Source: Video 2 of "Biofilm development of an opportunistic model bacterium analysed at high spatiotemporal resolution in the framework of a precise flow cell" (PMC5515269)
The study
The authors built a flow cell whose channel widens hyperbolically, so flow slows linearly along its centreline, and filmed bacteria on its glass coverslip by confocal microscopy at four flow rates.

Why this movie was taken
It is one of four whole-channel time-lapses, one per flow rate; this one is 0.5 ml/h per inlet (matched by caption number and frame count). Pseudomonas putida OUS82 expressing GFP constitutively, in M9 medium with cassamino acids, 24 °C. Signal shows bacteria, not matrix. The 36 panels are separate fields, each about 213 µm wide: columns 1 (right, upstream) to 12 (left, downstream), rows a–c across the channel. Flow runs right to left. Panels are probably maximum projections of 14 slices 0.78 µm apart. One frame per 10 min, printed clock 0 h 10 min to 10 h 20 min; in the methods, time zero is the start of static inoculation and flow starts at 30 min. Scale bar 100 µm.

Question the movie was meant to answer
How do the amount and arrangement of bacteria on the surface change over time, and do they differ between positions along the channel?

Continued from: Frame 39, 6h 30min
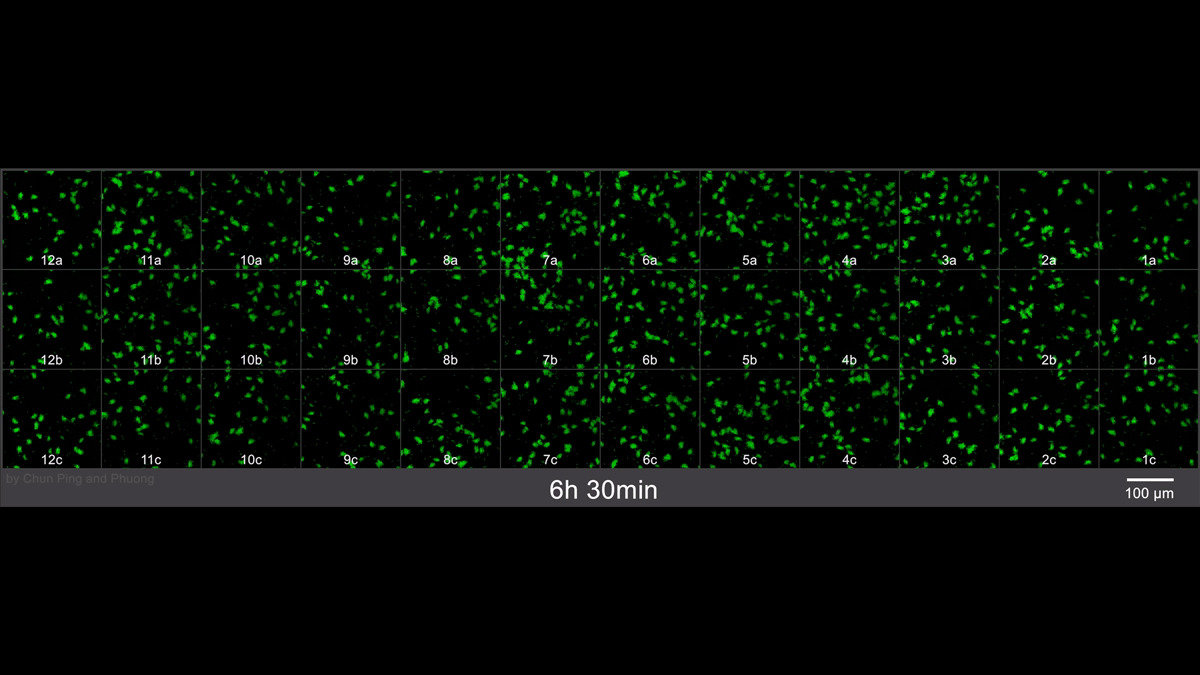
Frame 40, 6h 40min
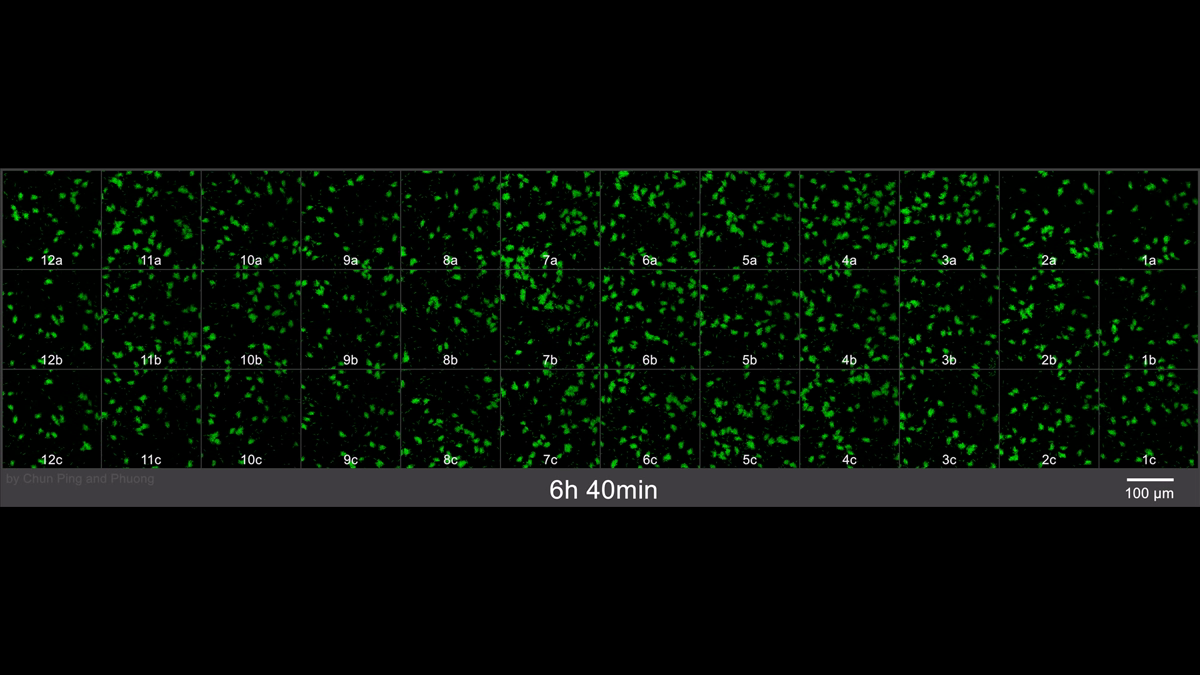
The wave of settling single bacteria continues along the whole channel, while the microcolonies stay in place. Specks roughly double again, from about twelve to 25 in a square of 100 by 100 µm. The rise is clear in 12b, 11b and 11c but equally strong in row c at the inlet end, so these cells are not simply accumulating downstream. More than four in five of those present at 6 h 30 min are still at the same sites at 6 h 40 min. They are therefore attached cells, joined by newcomers, rather than a passing stream. Group centres in the downstream fields brighten by only a few per cent, too little for a detection shift to explain a doubling.

Probably daughters at microcolony edges are let go, travel a short way and hold on again, with cells in the inflow as an alternative. That would spread descendants onto glass the founders left empty.

The apparent wholesale rearrangement in 12c is not detachment and recolonisation: its microcolonies now repeat those of 12b, down to the V-shaped cluster, so the wrong field was imaged or inserted. Nothing can be concluded about 12c here. Elsewhere retention holds.

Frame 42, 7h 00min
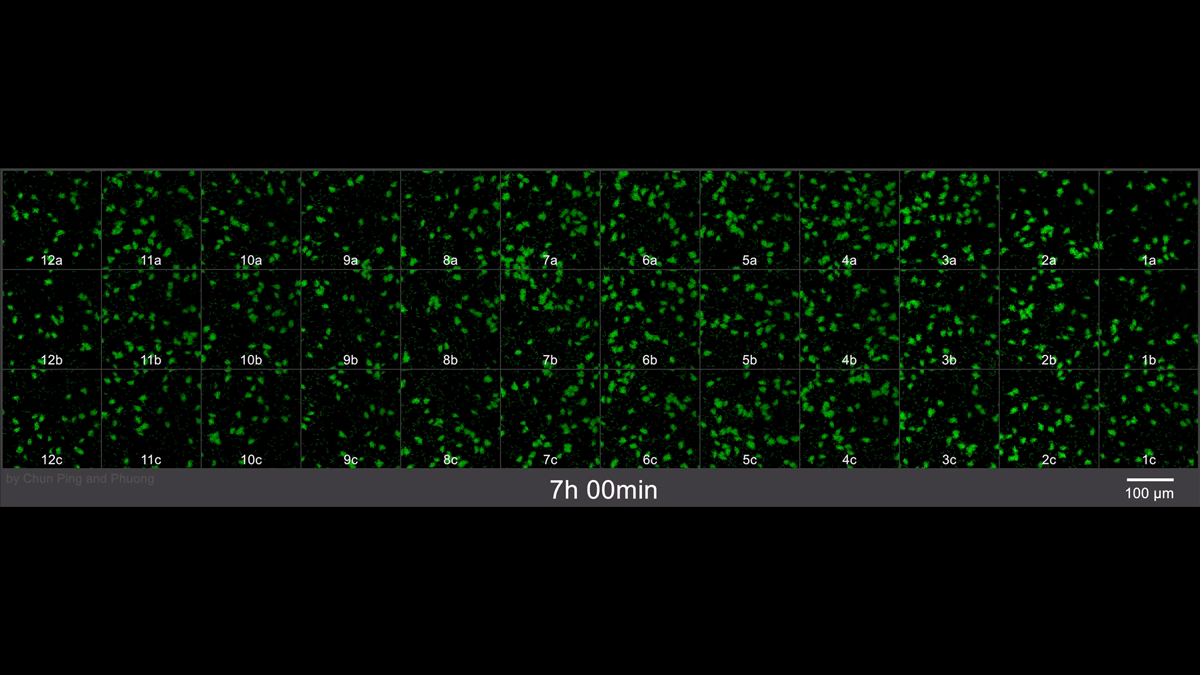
Attached single bacteria are becoming a second population on the glass. The small rods double again between 6 h 40 min and 7 h, to about 50 in a square of 100 by 100 µm in most fields, and pepper row c at the inlet as densely as fields farther down; 1a stays thinnest, at under half of that. Individual rods can be followed, since about 84% are at the same site ten minutes later against a few per cent by chance, so most have settled firmly.

A rise this fast across successive frames needs continuing supply, probably daughters leaving microcolony edges while others are retained. In P. putida IsoF such leavers re-attach in the gaps between microcolonies (PMC4309448). Because upstream and downstream glass fills at nearly the same rate, the cells probably come from nearby microcolonies; inflowing cells remain an alternative.

The microcolonies keep their places. Those in columns 11 and 12 have stopped gaining brightness and dim slightly, while those near the inlet still brighten, the first difference in behaviour along the channel.

From 6 h 50 min 12c shows its own microcolonies again, confirming the duplicated field rather than detachment.

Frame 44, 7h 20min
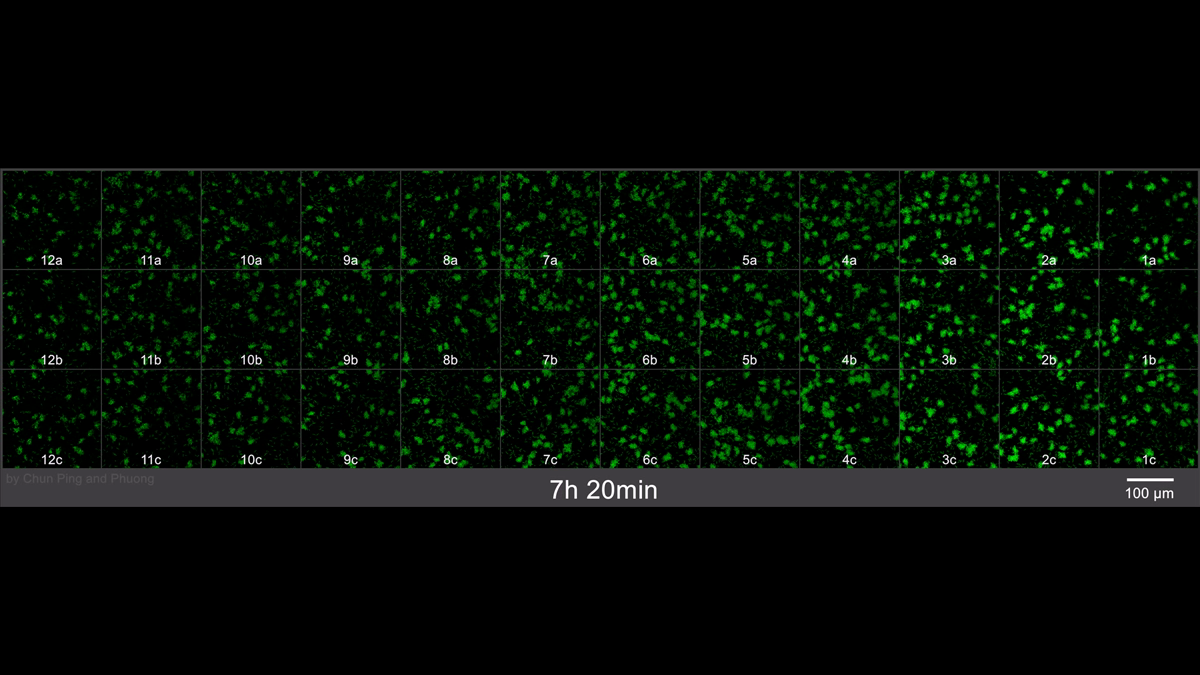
The downstream microcolonies now appear to be opening up, which suggests that dispersal has begun at that end of the channel. By 7 h 10 min the groups in columns 11 and 12 are dimmer and more ragged. By 7 h 20 min this reaches about column 7, and farther upstream in row a: the cluster in 7b has loosened into fragments and groups in 5a and 4a are fraying, while those in columns 1–3 stay bright and compact. In the last ten minutes column 12 loses about 30% of its GFP signal while column 1 gains about 10%, so the two ends are doing opposite things. A simple dimming would not fray outlines.

Upstream bacteria feed first, so medium reaching column 12 is probably poorer in oxygen or nutrients. That could lower cyclic-di-GMP and let LapG release LapA; neither is imaged. Alternatives are slower flow or an accumulating signal: in P. putida IsoF, quorum sensing in older biofilms leads to mass movement and collapse of microcolonies (PMC4309448).

Settled single rods continue to increase around intact microcolonies in 2b, 3b and 3c, so the shedding and resettling of individual cells precedes opening and looks like a separate step.

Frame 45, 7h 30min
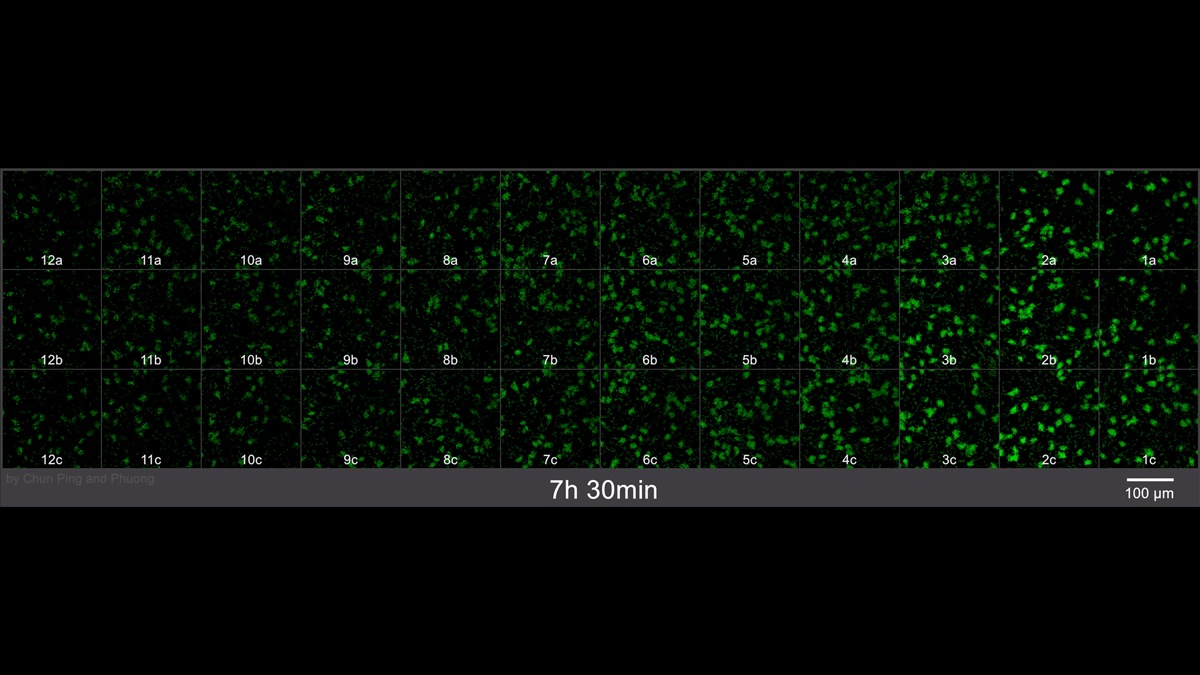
Dispersal appears to be advancing up the channel, against the flow. The ragged, dimmer state that had reached about column 7 at 7 h 20 min now extends through columns 5 and 4 into 3a. In 4a and 4b, most microcolonies keep their positions but break into smaller pieces, and the large group at the upper left of 3a splits into fragments. The single rods on the open glass between them hardly increase and mostly hold their sites, so cells let go by the opening groups are probably leaving with the flow rather than settling. Most groups in 3b and nearly all in columns 1 and 2 stay compact and bright, which argues against a channel-wide focus shift.

Flow cannot carry a chemical cue upstream. Growing demand could, however, move the point where oxygen or nutrients fall too low progressively toward the inlet, probably lowering cyclic-di-GMP and freeing LapA there. A signal accumulating downstream could shift its threshold similarly, so the front does not separate these. Slower downstream flow alone explains it less well, because that gradient is fixed.

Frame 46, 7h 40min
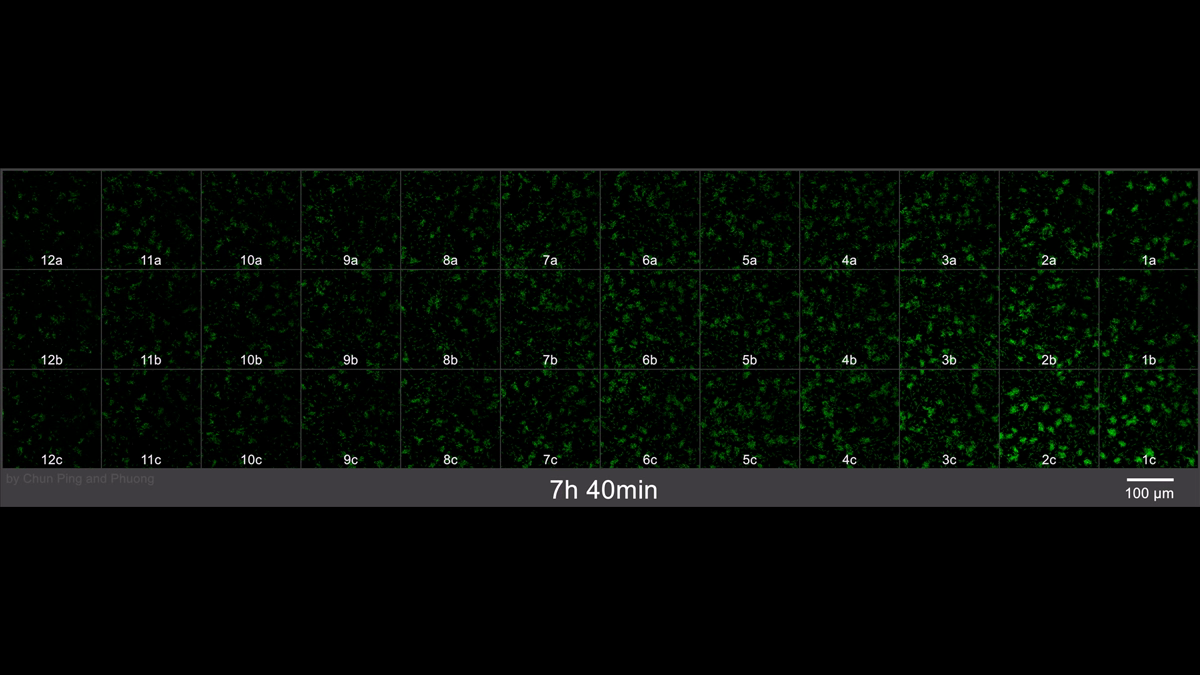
The dispersal front has now swept to the inlet end in rows a and b, with the largest loss of the whole sequence so far: the channel's GFP signal falls by about 40% in ten minutes. Microcolonies in 2a, 2b and 3b, compact at 7 h 30 min, become dimmer and frayed, as do the groups in 1b and the lower part of 1a. The C-shaped group in 2a and the large cluster in 2b keep their sites but break into strands and small clumps with gaps between. That is much faster than a division cycle, so cells are probably letting go. In other work, P. putida biofilms disperse rapidly under nutrient stress when LapG cuts LapA (PMC5741744).

The single rods on the open glass do not increase to account for the lost signal, and downstream they begin to decline, with fewer holding their sites. Many released cells therefore probably leave with the flow. Groups in 2c and 1c stay mostly bright and compact, showing that opening runs unevenly across the channel; sequential scanning could add to that slant.

Reaching cells so near the inlet makes simple depletion more demanding: medium there should be among the freshest, unless slow flow lets oxygen or a preferred amino acid run low early.

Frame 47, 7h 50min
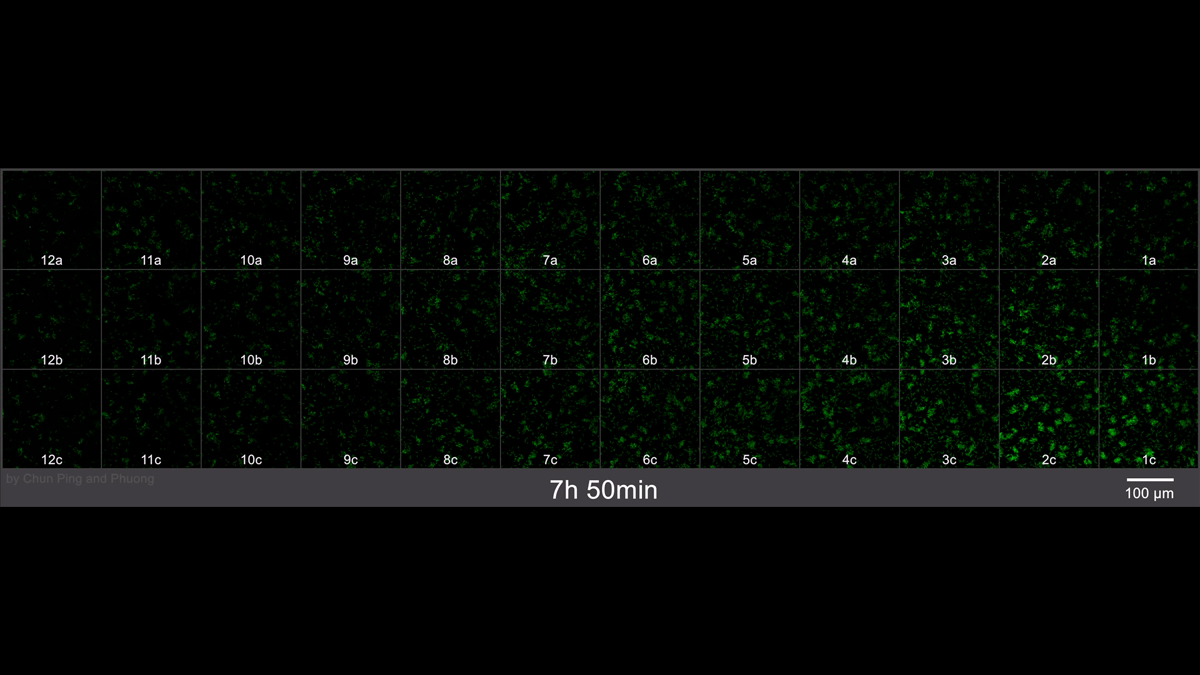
Dispersal has now opened the last compact groups of 1a, leaving only the row c side of the inlet region largely unopened. The two brightest microcolonies in 1a, compact at 7 h 40 min, shrink to dim, ragged remnants, while the C-shaped group in 2a and the groups in 2b thin further at their old sites. Single rods on the open glass do not visibly increase to match the lost GFP signal, and in 1a they also look fainter. Many released cells have therefore probably left with the flow, although some defocus could contribute.

Microcolonies in 1c and 2c are somewhat dimmer but still mostly compact a full imaging cycle after 2a frayed, so scanning order alone no longer explains the slant across the channel. Perhaps unequal inlet streams keep that side better supplied with oxygen or nutrients. Opening this close to the inlet strains depletion by the imaged cells alone, unless bacteria upstream of column 1 also consume the medium.

Downstream the single rods are disappearing too: in columns 11 and 12 they have fallen by nearly half from their maximum, so release is not confined to the microcolonies.

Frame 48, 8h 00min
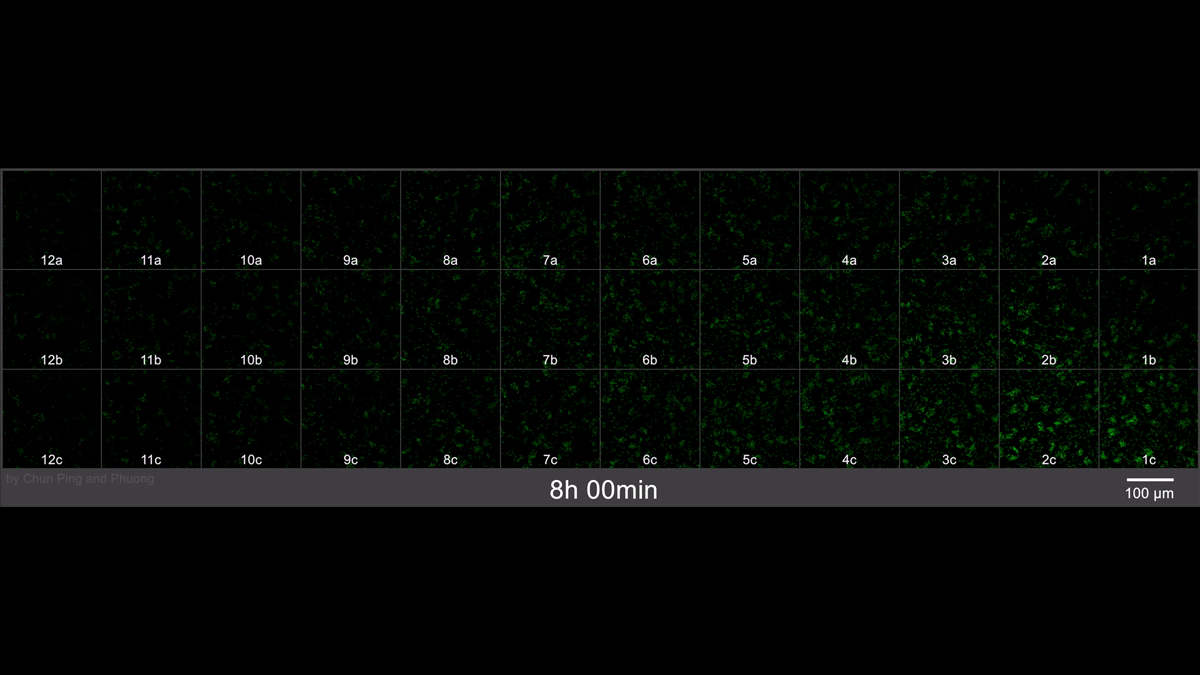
The last compact refuge, on the row c side near the inlet, is now opening too, so dispersal reaches essentially the whole imaged channel, though with a lag across it. In 2c, microcolonies that were still mostly compact at 7 h 50 min keep their sites but become dimmer, thinner and gapped, some splitting into short strands. They now resemble those of 2a and 2b about 20 minutes earlier. Groups in 1c also dim, but remain among the brightest.

Ordinary GFP is stable, so ten minutes is too short for its turnover to explain the fading. Fewer overlapping cells fits better, given the fraying, although reduced detection could contribute.

Single rods stay dense around the remnants in 3b and 3c but no longer increase anywhere, and fewer than half of those that had settled by 7 h 20 min still hold their sites. The settled cells therefore seem to be releasing along with the microcolonies, as expected if both depend on the same adhesion. Downstream clearance also continues: columns 10–12 lose almost half of their remaining signal in these ten minutes, and their single rods fall by nearly as much.

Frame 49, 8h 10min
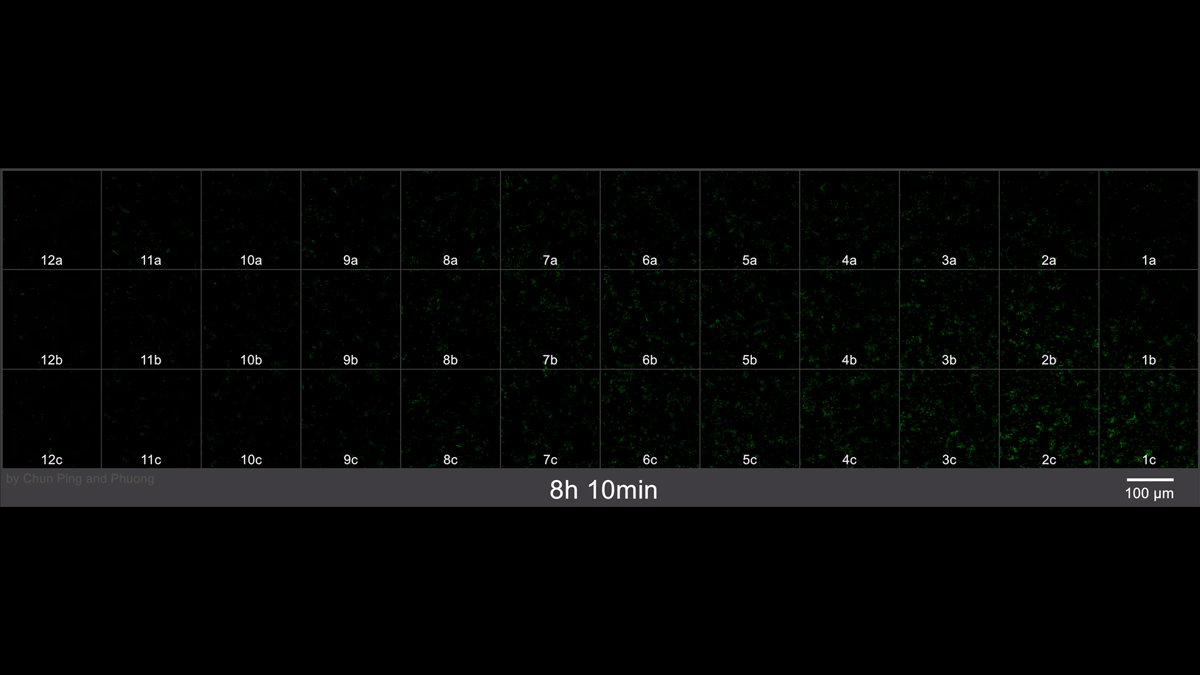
The last compact microcolonies have now lost their cohesion, and loss from the surface layer is catching up with release. In 2c and 1c the groups that were still solid at 8 h keep their sites but break into open clumps, strands and curved arcs. Some remnants in 2c now look like incomplete rings around a dim middle, as if inner cells left before outer ones. Motile cells breaking out from inside could do this, but random gaps could look similar here.

Single rods around 2b, 3b and 3c no longer build up and look sparser and fainter, and only about a fifth of those settled at 7 h 20 min still hold their sites, so they are probably leaving with the flow faster than opening groups replace them. GFP signal falls in every column, however, so reduced detection may exaggerate the loss; the fraying is stronger evidence.

Clearance keeps its order along the channel. Columns 10–12 lose about 85% of their remaining signal in ten minutes, and columns 11 and 12 are now nearly empty, while row c near the inlet loses a little over half.

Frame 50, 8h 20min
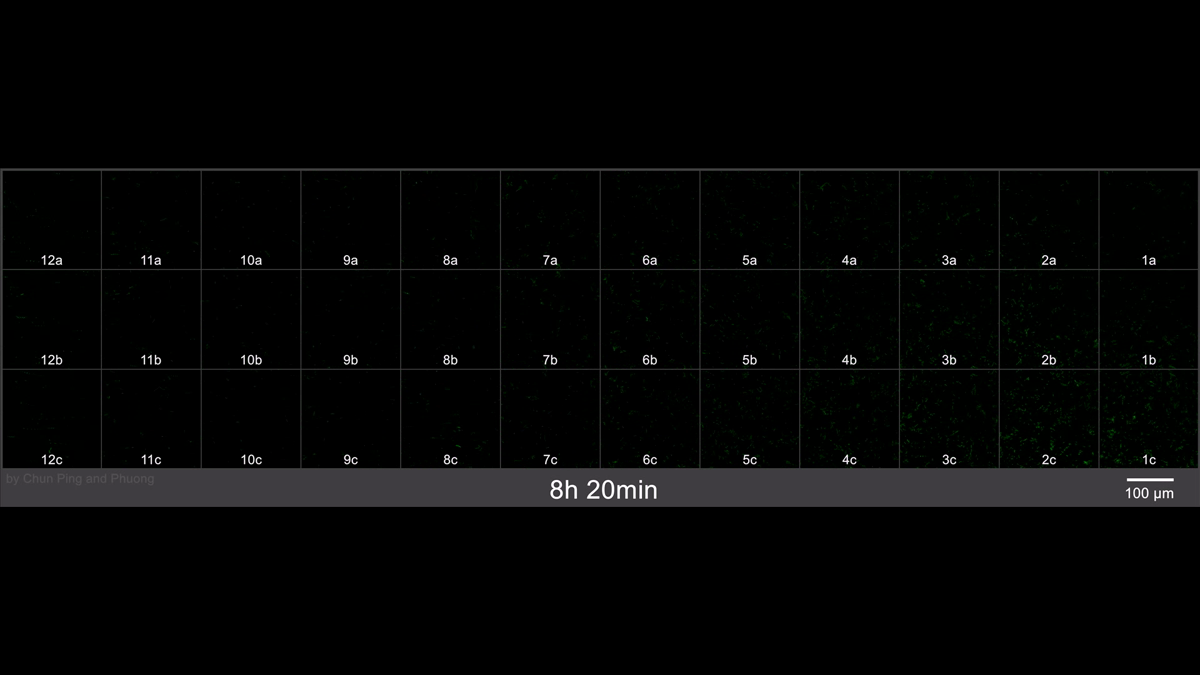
The biofilm is now losing most of its remaining cells from the surface layer, so dispersal has moved from loosening to clearance. In 2c the open clumps and ring-like remnants of 8 h 10 min mostly give way to separated rods and short strands, while 2b and 1b thin out. A few remnants keep their sites, such as the forked group in 2b and small clumps in 1c and at the edge of 2c, so some cells still hold to the glass or to each other. Loose rods also thin around 3b and 3c, so released cells are probably leaving with the flow rather than resettling.

GFP signal drops everywhere, and reduced detection may add to it, but the broken-up groups in 2c point to real loss. Columns 8–12, which opened first, are nearly empty, whereas row c near the inlet, which opened last, keeps the most cells. What remains therefore now follows the timing of release rather than the original seeding. A short line of spaced dots in lower 2c could be one swimmer caught in successive slices, or simply neighbouring cells.

